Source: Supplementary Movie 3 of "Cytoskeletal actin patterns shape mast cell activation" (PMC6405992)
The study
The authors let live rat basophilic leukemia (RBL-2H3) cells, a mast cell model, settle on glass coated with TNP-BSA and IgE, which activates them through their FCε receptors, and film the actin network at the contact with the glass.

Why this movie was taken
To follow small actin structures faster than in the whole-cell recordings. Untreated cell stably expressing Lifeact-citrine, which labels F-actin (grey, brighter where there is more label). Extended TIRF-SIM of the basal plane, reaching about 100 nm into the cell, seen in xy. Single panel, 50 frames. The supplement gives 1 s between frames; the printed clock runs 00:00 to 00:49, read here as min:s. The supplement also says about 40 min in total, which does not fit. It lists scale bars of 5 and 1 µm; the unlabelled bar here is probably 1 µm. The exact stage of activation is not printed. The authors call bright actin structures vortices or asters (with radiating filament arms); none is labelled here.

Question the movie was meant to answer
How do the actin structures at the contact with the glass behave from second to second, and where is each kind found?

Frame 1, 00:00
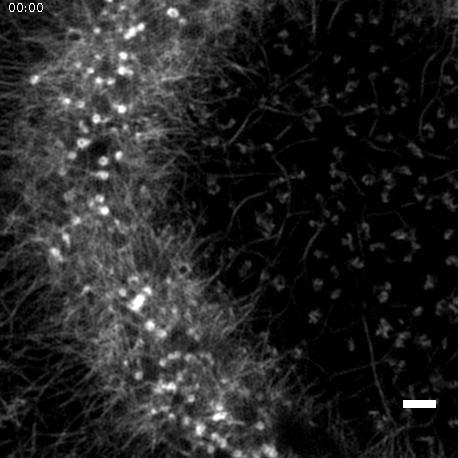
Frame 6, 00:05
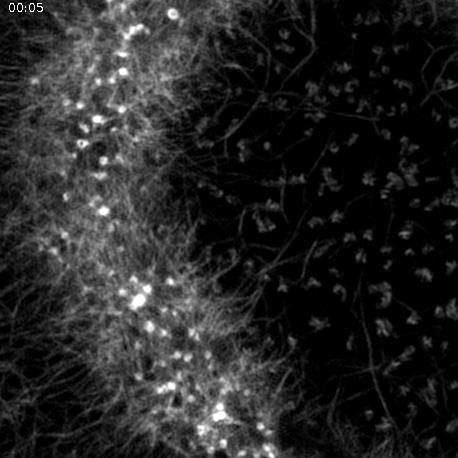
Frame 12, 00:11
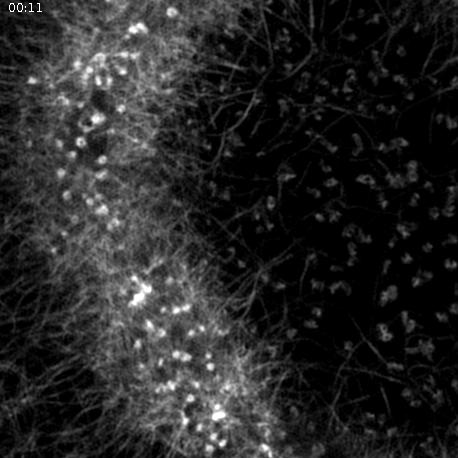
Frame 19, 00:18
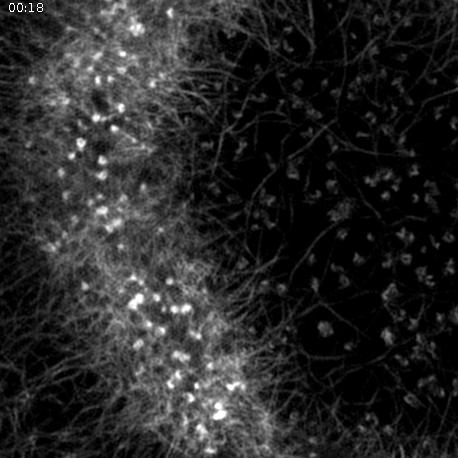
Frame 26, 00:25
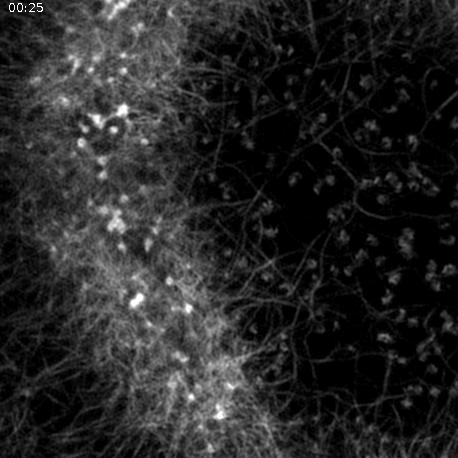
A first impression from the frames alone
Foci fade and return at the same sites, as if the cortex keeps a memory of position. Measured in the summary: of foci that faded for at least 5 s, 29% reappeared within 0.1 µm in the next 12 s, against 1.5% for nearby mesh points. The last focus of the old row beside the cluster is an example: it dims from about 00:32 and brightens again at its own site by 00:42. Inference: a membrane platform, an adhesion-like site or an actin remnant below the detection threshold may seed regrowth. A remnant would make this flicker rather than true renewal.

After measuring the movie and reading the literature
Dimmed actin spots return; true renewal unproven
In one activated mast cell, about a third of actin spots that dim are seen again near the same place within seconds, but in most cases (24 of 28 at the middle setting) the spot never fell to typical background, so rebuilding at a remembered place is shown for only a few weak spots at most.

The cell is rebuilding its cortex at the activating glass, and the bright foci are the Arp2/3-associated patterns the authors call vortices and asters. The claim is that a focus vanishes and is rebuilt at the same spot, as if the place were remembered. What would mark the place cannot be tested here: only F-actin is labelled, in one cell.

Counted as the first reader did, the claim reproduces: 38/103, 28/84 and 29/72 foci undetected for five seconds are seen again within 0.1 µm in the next twelve. But undetected is not gone. Matched mesh points light up in about 10-13% of cases, not 1.5%. At the middle threshold 24 of 28 returners never fell below the mesh median; by the looser upper-quartile cut only 13 of 28 stayed above, and at the lowest threshold 8 of 38. So how many 'never went off' depends on the definition. The named example dims but stays visible; it is not renewal.

Under five consecutive frames at mesh level, returns fall to 6/34 or 3/30 against 1.6% or 0.7% at matched points, with a steep fall over 6-9 pixels. Planted renewals were mostly found. The excess rests on nine distinct events, mostly weak foci; at least one looks like a neighbour moving in, others grow in place. At the lowest cut it thins to 1/16, 1/7 and 0/3. None of 16 bright foci returned, though that cannot exclude a rate up to about 20%.

One result speaks against my own reading: returners and non-returners had nearly equal gap minima, so a visible remnant does not predict return, and residual-matched controls return about three times less often. Site persistence of some kind is therefore real at the crude level; its depth and cause are open.

In Movie 8, the only other testable film, 8/48 foci returned against 4.9% nearby, typically without reaching mesh level; Arp2/3 was higher at returning sites, but so was actin. The other opened movies are unsuitable.

The paper shows this field in Fig. 2c with limited migration around median positions and constant number, and patterns lasting minutes in Fig. 3e,f. Intensity fluctuation in a longer-lived patch is the simplest account (inference). Repeated activity on a persisting host is known for clathrin structures.

Verdict: return near the same site is real; much of it is dimming rather than renewal; true renewal about 16%. Two-colour raw data with Arp2/3 or FcεRI through mesh-level gaps would settle it.

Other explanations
(1) True renewal at a marked site. For: 6/34 and 3/30 strict returns v 1.6% and 0.7% matched; planted controls found. Against: 9 distinct events in all, mostly weak; 0/16 bright; returns often 2-3 px off; one cell. About 15-20% as a real minority process; mark untested.
(2) A neighbouring focus moves in. For: x136,y375 by eye; rates 2.5-4.7% at 4-6 px for the two lower thresholds. Against: x77,y220, x145,y272, x82,y105 look like growth in place. Likely for some events.
(3) Local hot zone, such as a hole rim. Against as sole cause: about 0.5-2% by 6-9 px; possible below about 5 px.
(4) Motion in depth out of and back into the ~100 nm field. Not testable in one TIRF channel.
(5) Drift, repeated frames, saturation: not supported. Display or label decline late in the movie deepens absolute gaps; local contrast was used.

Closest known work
Nearest opened: PMC6405992 (source): same field, positional stability, Arp2/3 preceding actin; no recurrence analysis.
PMC3062526 (opened by keyword): clathrin structures host repeated scission at 'hot spots', about 50% non-terminal, with dynamin flickering on a persisting host; same logic, different structure, cell and label.
PMC5316839 (opened by keyword): HeLa vortices and asters, Arp2/3 residence mean 20±10 s; nothing on recurrence in the passage.
PMC5762918 (opened by keyword): rhythmic cortical waves in stimulated immune cells with F-BAR and membrane-shape feedback; collective waves.
PMC11378572 (abstract only): mast-cell actin waves, formins before Arp2/3.
Left as new: only a weak, 9-event hint that single mast-cell foci are rebuilt after mesh-level seconds. Podosome searches gave no matching title or abstract; search limited.

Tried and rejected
Random mesh control: too lenient. Movie 5 file: ring closes within tens of frames, inconsistent with 200 ms. Movie 4: tracking overlay. Movies 10, 11: 5 s/frame, few foci. Movie 8 at higher thresholds: 2/20 and 2/8, returners' gap minima 1.8-2.1, never off. Residual remnant as predictor of return: not supported in the main movie (0.45 v 0.41). Arp2/3 in gap: confounded.

